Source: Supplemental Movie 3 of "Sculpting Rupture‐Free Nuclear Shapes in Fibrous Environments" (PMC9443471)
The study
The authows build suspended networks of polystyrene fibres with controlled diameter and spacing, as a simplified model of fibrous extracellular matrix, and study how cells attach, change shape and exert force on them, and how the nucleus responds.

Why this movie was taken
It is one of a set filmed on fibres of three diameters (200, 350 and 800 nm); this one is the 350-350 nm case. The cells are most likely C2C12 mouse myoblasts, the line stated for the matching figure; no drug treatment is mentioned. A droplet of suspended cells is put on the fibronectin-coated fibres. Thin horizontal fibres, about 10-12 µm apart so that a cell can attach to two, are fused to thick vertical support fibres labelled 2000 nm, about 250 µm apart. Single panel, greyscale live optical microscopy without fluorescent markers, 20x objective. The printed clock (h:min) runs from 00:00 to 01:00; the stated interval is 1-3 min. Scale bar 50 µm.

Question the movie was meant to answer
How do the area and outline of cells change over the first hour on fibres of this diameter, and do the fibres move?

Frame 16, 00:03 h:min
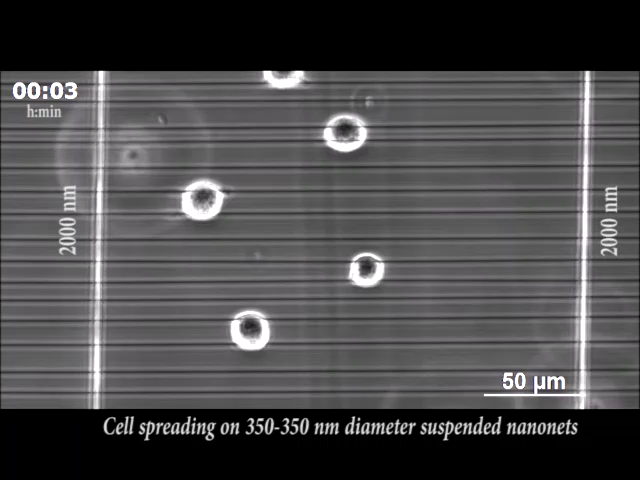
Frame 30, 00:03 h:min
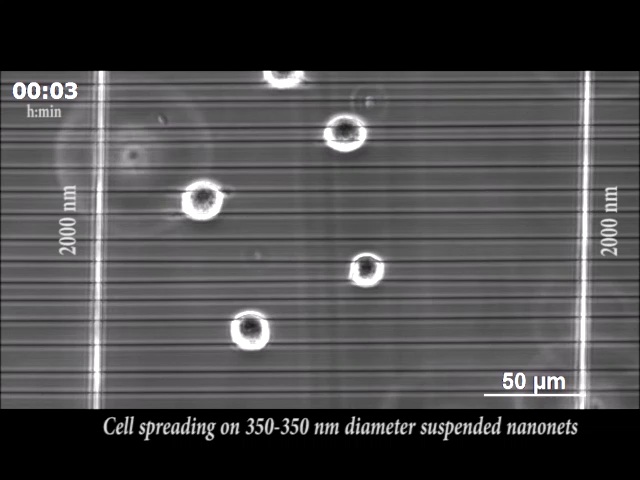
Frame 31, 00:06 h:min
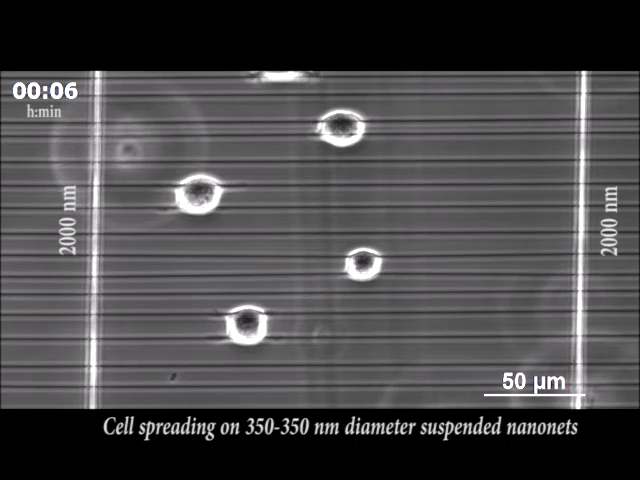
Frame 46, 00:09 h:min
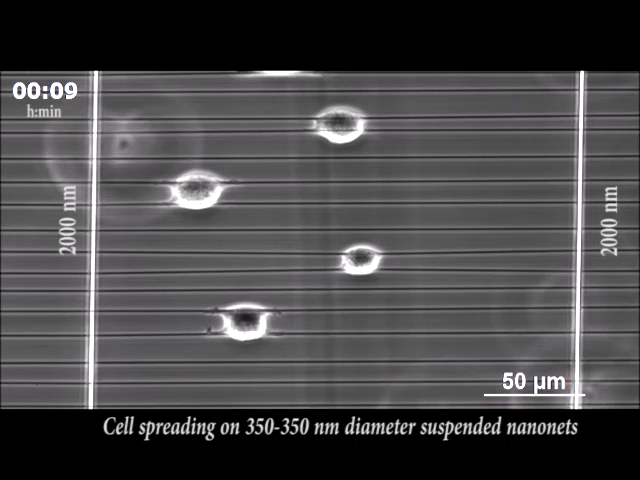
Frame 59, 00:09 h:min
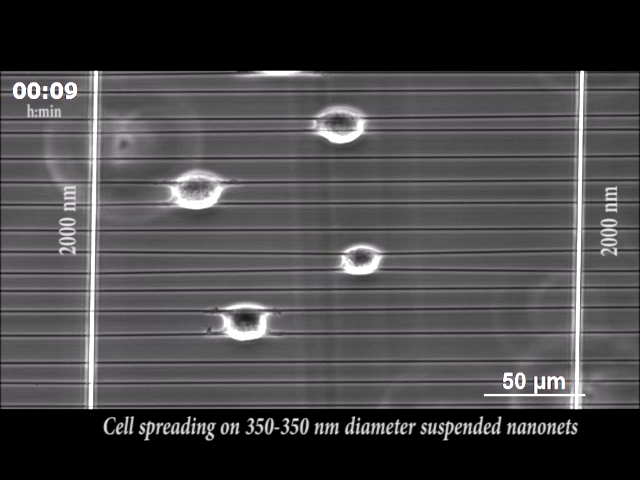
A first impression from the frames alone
The cell that spreads last bends its fibres first. Seen: by 00:03 the smallest cell, still round and without an extension, has each fibre dipping about 0.4 µm, rising to about 0.9 µm at 00:09, when the other pairs have moved about 0.3 µm or less. Its body hardly lengthens until after 00:21. Known: adhesion must precede load transfer to a fibre, and spreading on flat substrates usually runs protrusion first, strong contraction later. Inference: load transfer here does not require visible spreading, and high cortical or myosin tension might hold the cell round while it pulls. Alternatives are slacker fibres, a mid-span position where fibres are softest, earlier landing, or partial wrapping of the rounded body around the fibres. One cell only.

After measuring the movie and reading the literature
A still-compact cell bends its fibres early
In one movie, 1 of 4 cells pulled its two supporting fibres together within minutes while still compact and without visible extensions, whereas its three neighbours stretched along their fibres before bending theirs by as much.

The cause of this event is untested: no inhibitor, myosin marker or fibre-tension measurement exists for it. What can be seen is as follows.

A suspended cell landing on two fibronectin-coated fibres usually extends along them and pulls them together as it lengthens. In this movie 1 of 4 whole cells, the smallest, does it differently. At 3 min, while round with no visible extension, each of its fibres is bent inward 0.45 µm, then 0.86 µm at 6 min and 1.15 µm at 9 min. Its neighbours bend theirs by less than 0.1 µm at 3 min and 0.2-0.35 µm at 9 min; empty fibres move 0.06 µm or less. The first reader's account needs one correction: the cell does lengthen by about 30% between 3 and 9 min. It then stalls for about 12 min with the dip nearly steady. Neighbours reach a comparable dip only when 1.4-1.9 times their 3-min length.

Span position, fibre gap and linear slackness do not explain this. Earlier landing may contribute, since slight bending may exist in the first image, but all four cells were already settled along the fibres then, and an equally settled neighbour bends its fibres last. The rate of pulling is not exceptional either; what differs is its timing relative to elongation.

The likeliest account is that the tensed surface of a compact, adhering cell pulls directly across the gap. The paper shows adhesions along the whole cell at 5-10 min (Fig S4) and steep early stress fibres (Fig 2), so early pull across the fibres is plausible, and a given early dip means less total force than later. ROCK inhibition enlarges final spread area (Fig S7), compatible with tension restraining spreading, but not a test of the first minutes. Passive adhesive wrapping remains possible.

The pattern does not repeat strongly: 0 of 3 other movies. One cell on 200 nm fibres shows a weak dip while round; the cell on mixed fibres protrudes first.

The paper uses these dips to compute force and plots averages rising with area; I found no early single-cell traces. Force before spreading is known in kind: transient forces on pillars (PMC2581916) and myosin-driven contraction of round fibroblasts between beads (PMC4275901). What remains is one cell with a sustained early pull and stalled elongation on a fibre pair: real, modest, and in need of many single-cell dip-versus-length traces with an inhibitor.

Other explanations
1) Slacker fibres: about 10%. Linear slackness scales the whole curve; end dip is intermediate (1.75 µm against about 1.25, 2.1, 2.2) but the early share is 2.5-6 times higher. Nonlinear stiffening not excluded; no probe of fibre tension.
2) Mid-span softness: about 3%. The top cell sits at about 51% of the span and the small one at about 55%, yet 0.08 versus 0.45 µm at 3 min.
3) Earlier landing: about 10-15%. For: slight inward displacement at 00:00. Against: all four cells are already within 1.3 µm of their later position along the fibres at 00:00, and the left cell, as settled (0.2 µm) as the small one (0.3 µm), dips last. A shift cannot explain dip at matched length. True landing times are before the clock, so not settled.
4) Passive adhesive wrapping or surface tension without myosin: about 25%, overlapping the best explanation. Order-of-magnitude inference only: 1 nN/µm over tens of µm is about 10 nN.
5) Small or weakly protruding cell with ordinary contraction: about 20%, overlapping. It later reaches about 50 µm.
6) Optical, drift or tracking artefact: under 3%; empty fibres stay straight.
7) Narrow fibre spacing: not supported; gaps at 3 min are small 9.5, top 6.5, left 10.9, lowest 12.0 µm, so it is not the extreme.

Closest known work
Nearest outside paper opened: PMC2581916, fibroblasts spreading on fibronectin pillars: transient small forces at first contact, low force in fast protrusion, 5-fold rise in late contraction. Same: some force before spreading. Different: force then is transient and poorly measurable there.
PMC4275901 (opened): rounded 3T3 fibroblasts between two fibronectin beads deform through cortical myosin II; blebbistatin stops contraction. Same: unspread cell pulls on two contacts. Different: trap forces of tens of pN, no spreading sequence.
PMC9443471 (opened): source, same assay, means only.
Abstract or opening only: PMC10465724 (platelet forces during spreading), PMC10497540 (protrusions coiling round fibres).
What is left as new: a single cell holding a sustained dip on a fibre pair for about 12 min with stalled length. Parallel-plate work on round cells is remembered only; search did not return it.

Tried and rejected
Linear compliance alone: rejected by curve shape. Mid-span softness: rejected by the top cell. Pure time shift: rejected by length matching. Narrow gap: rejected. Drift or halo: rejected by control fibres.
Results against the reading: strong form absent in Movies 2, 4, 5; Movie 5 protrudes first; the small cell does lengthen 30% during most of its dip rise; its maximum dip rise per 3 min (0.41 µm) is only modestly above the left cell's later 0.33 µm, so its pulling rate is not unusual, only its timing relative to length; slight displacement at 00:00 fits earlier contact.
Failed measurements: automatic area after about 18 min (halo splits); some top-cell lengths from 30 to 39 min; left-cell lower fibre after about 30 min; Movie 4 lengths after 8 min and for the lower cell; Movie 2 upper fibre at several times; Movie 5 thin fibre lost at 0 min and after 18 min. A kink before landing is not testable, since every cell is present at 00:00.

